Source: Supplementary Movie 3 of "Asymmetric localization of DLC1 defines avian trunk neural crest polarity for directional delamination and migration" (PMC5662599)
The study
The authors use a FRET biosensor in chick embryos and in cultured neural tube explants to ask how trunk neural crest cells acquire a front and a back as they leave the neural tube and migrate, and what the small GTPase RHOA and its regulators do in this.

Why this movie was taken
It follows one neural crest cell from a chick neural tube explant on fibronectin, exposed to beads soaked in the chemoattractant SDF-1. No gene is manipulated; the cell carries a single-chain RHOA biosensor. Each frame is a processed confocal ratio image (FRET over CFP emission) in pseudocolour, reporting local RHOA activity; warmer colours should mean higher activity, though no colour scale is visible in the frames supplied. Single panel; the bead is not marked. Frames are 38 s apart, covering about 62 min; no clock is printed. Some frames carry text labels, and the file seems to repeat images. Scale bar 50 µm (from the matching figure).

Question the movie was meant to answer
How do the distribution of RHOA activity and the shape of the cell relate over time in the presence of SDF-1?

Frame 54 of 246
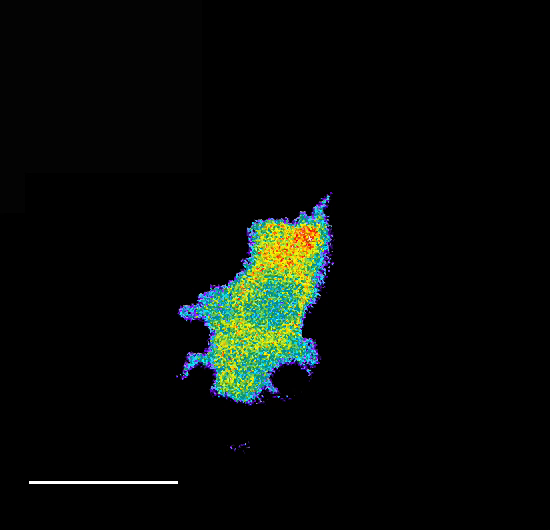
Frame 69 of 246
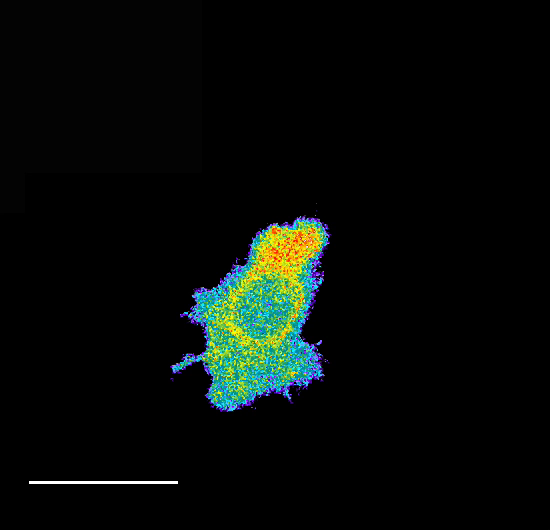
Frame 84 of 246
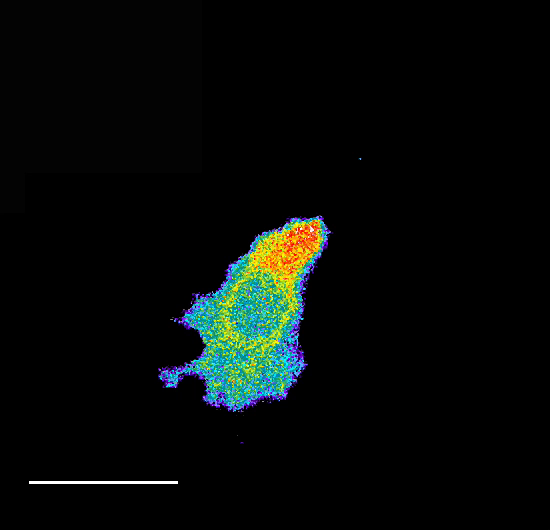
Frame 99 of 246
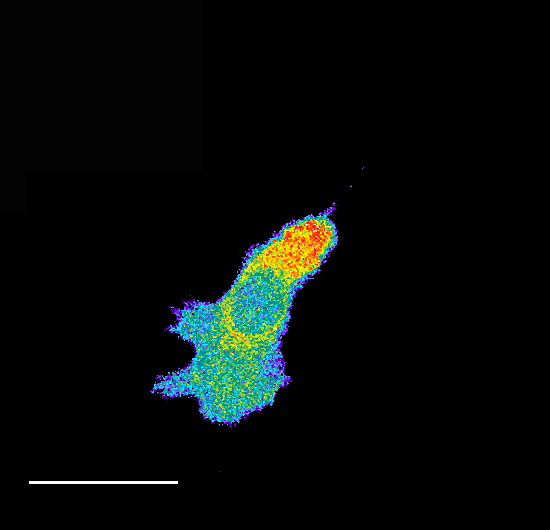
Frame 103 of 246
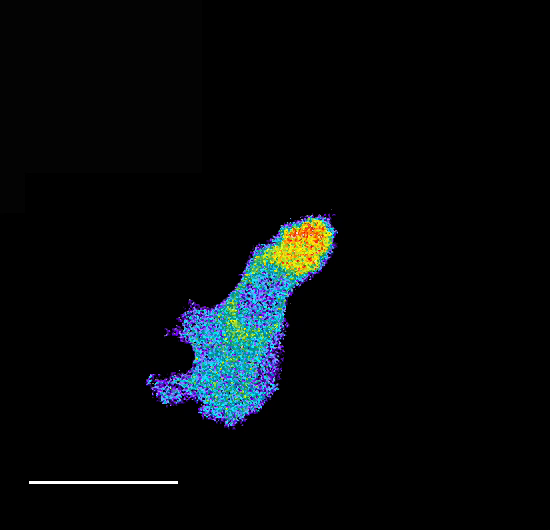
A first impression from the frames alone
The active domain ends abruptly at the nucleus, which fills much of the cell's width. Seen: after the jump, high RHOA activity is confined behind the low-ratio oval and falls steeply at its rear face. The border stays with the oval as the waist narrows (frames 84-99) and persists during the late global drop. Inference: a nucleus wedged in a narrow cell could act as a plug, limiting exchange of active RHOA, GEFs or cytoplasm between rear and front and so stabilising polarity. A geometric plug for RHOA polarity is not suggested by the background.

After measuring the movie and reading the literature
RHOA border meets nucleus; no plug shown
In this one crawling cell the strongest RHOA signal stays behind the nucleus, but the sharp edge is mostly the dim nucleus itself: beside it the signal fades more gradually, and the edge was about as sharp when the cell was wide.

First, what is missing: the movie has no nuclear dye, dead sensor, z-stack or diffusion measurement, so the proposed cause, a nucleus plugging a narrow cell, cannot be tested directly. What can be tested is what such a plug predicts.

The observation is partly right. In 50 of 50 frames after the jump, none of the hottest tenth of the cell lies beside the centre of the dim oval, probably the nucleus. Along the axis the ratio falls by 0.45 to 0.68 over 7-9 um at its rear face, and the oval takes 0.54 rising to 0.67 of the cell width.

The sharpness is mostly the oval's. Its front face is about as steep as its rear, and the rear face was about as steep before the jump (0.064-0.077 per um) as in frames 54-99 (0.072-0.080); only the last four frames are steeper, 0.109. In the single DN-DLC1 cell, which lacks polarity, the oval is again a dip with similar slopes on both sides in two frames. Its colour scale differs, so only its two sides can be compared.

Beside the nucleus, where a plug must act, the ratio is graded: 1.91 behind, then 1.74, 1.67 and 1.50 along the flanks, and 1.48 in front, in frames 84-99 at matched distance from the cell edge.

Timing does not favour a plug. Rear-front contrast rose from 0.18 to 0.34 while nuclear occupancy stayed at 0.53-0.54, then was 0.38 and 0.33 as occupancy rose. The raw correlation is positive (0.47) because both trend with time; after detrending it is negative. One autocorrelated cell neither proves nor disproves.

The confinement is not general among the cells I could count. In Movie 1 over a quarter of the hottest pixels lie beside the nucleus in 44 of 48 frames, and in early Movie 2 in 26 of 26. Tracking failed in Movie 7 and later Movie 2, so they are not counted.

The paper shows this border in Fig. 1l and draws the nucleus as the back-front divide in Fig. 1d and f; it attributes polarity to DLC1 at the front. Images were taken with the pinhole at maximum, so the oval probably mixes nucleus with cytoplasm above and below.

Against this reading, frames 100-103 show a more step-like fall beside the nucleus, in four frames during a whole-cell colour drop. I put the plug near 6%. The nuclear piston is known from a review's citations as a pressure mechanism in 3D. The plainest account is the published RHOA polarity seen against a dim nucleus.

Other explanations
1. Geometric nuclear plug (about 6%). For: the hottest zone stays behind the oval in 50 of 50 frames; raw rho contrast-occupancy 0.47; step-like flank signal in frames 100-103. Against: contrast rose before occupancy did; edge similar in the wide cell; about 4 um of cell remains each side of the oval in 84-99, dim margin included; high RHOA extends beside the nucleus in 2 other cells.
2. Perinuclear RHOA activation plus a rear pool (about 12%). For: yellow rim round the oval; the discussion cites GEF-H1 for perinuclear activation. Against: the rim may be thicker cytoplasm; not separable here.
3. Thickness or low-intensity ratio bias without a RHOA gradient (about 7%). For: low ratio at cell edges, open pinhole, no dead-sensor control in what I read. Against: rear-front difference of 0.43 at matched edge distance in 84-99; the paper's DLC1 and DN-DLC1 cells lose the back/front difference (Fig. 4i). Edge distance is only a rough proxy for thickness.

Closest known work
Nearest opened: PMC5662599 (source; passages, Methods, Figs 1, 2, 4, 6): same cell, same rear zone beside the nucleus, explained by DLC1/NEDD9. What is left as new is only the untested plug idea and the edge-slope measurements. PMC6158345 (opened, passages): review of 3D protrusion mentioning nuclear pistoning and citing Petrie 2014 Science on compartmentalized pressure; same idea of the nucleus dividing the cell, but pressure in 3D, not RHOA on 2D fibronectin; the original was neither found nor read. PMC2603592 (opened, passages): RhoA FRET with outer and inner high rings and higher tail activity; resembles the rim, no plug in the passages read. PMC7971540 (abstract only): model of cell shape and Cdc42/Rho polarity. PMC7380942 (abstract only): high rear RhoA kept by biochemical interactions.

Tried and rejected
Cytoplasm-only sigmoid fits: widths unstable (10-37 um window means) and pixels missing. Raw polarity-occupancy correlation: positive, negative after detrending, autocorrelated. Border tracking: oval moves too little. Ellipse fits before frame 54 are less reliable, so pre-jump evidence rests on axial slopes. Hand-drawn lines: Movie 1 frame 4 ran out of the cell; Movie 7 frame 12 shows no far-side recovery; Movie 2 frame 104 is steep on the hot side (0.132) but shallow on the far side (0.041); Movie 1 hot-side slopes are 0.11-0.20 in colour units, but its scale in Fig. 1e is 1-1.8, so slopes are not compared across movies. Automatic nuclear tracking failed in Movie 7 and later Movie 2. Ten searches found no paper testing a nuclear plug for RHOA polarity; they cover titles and abstracts of open papers only.

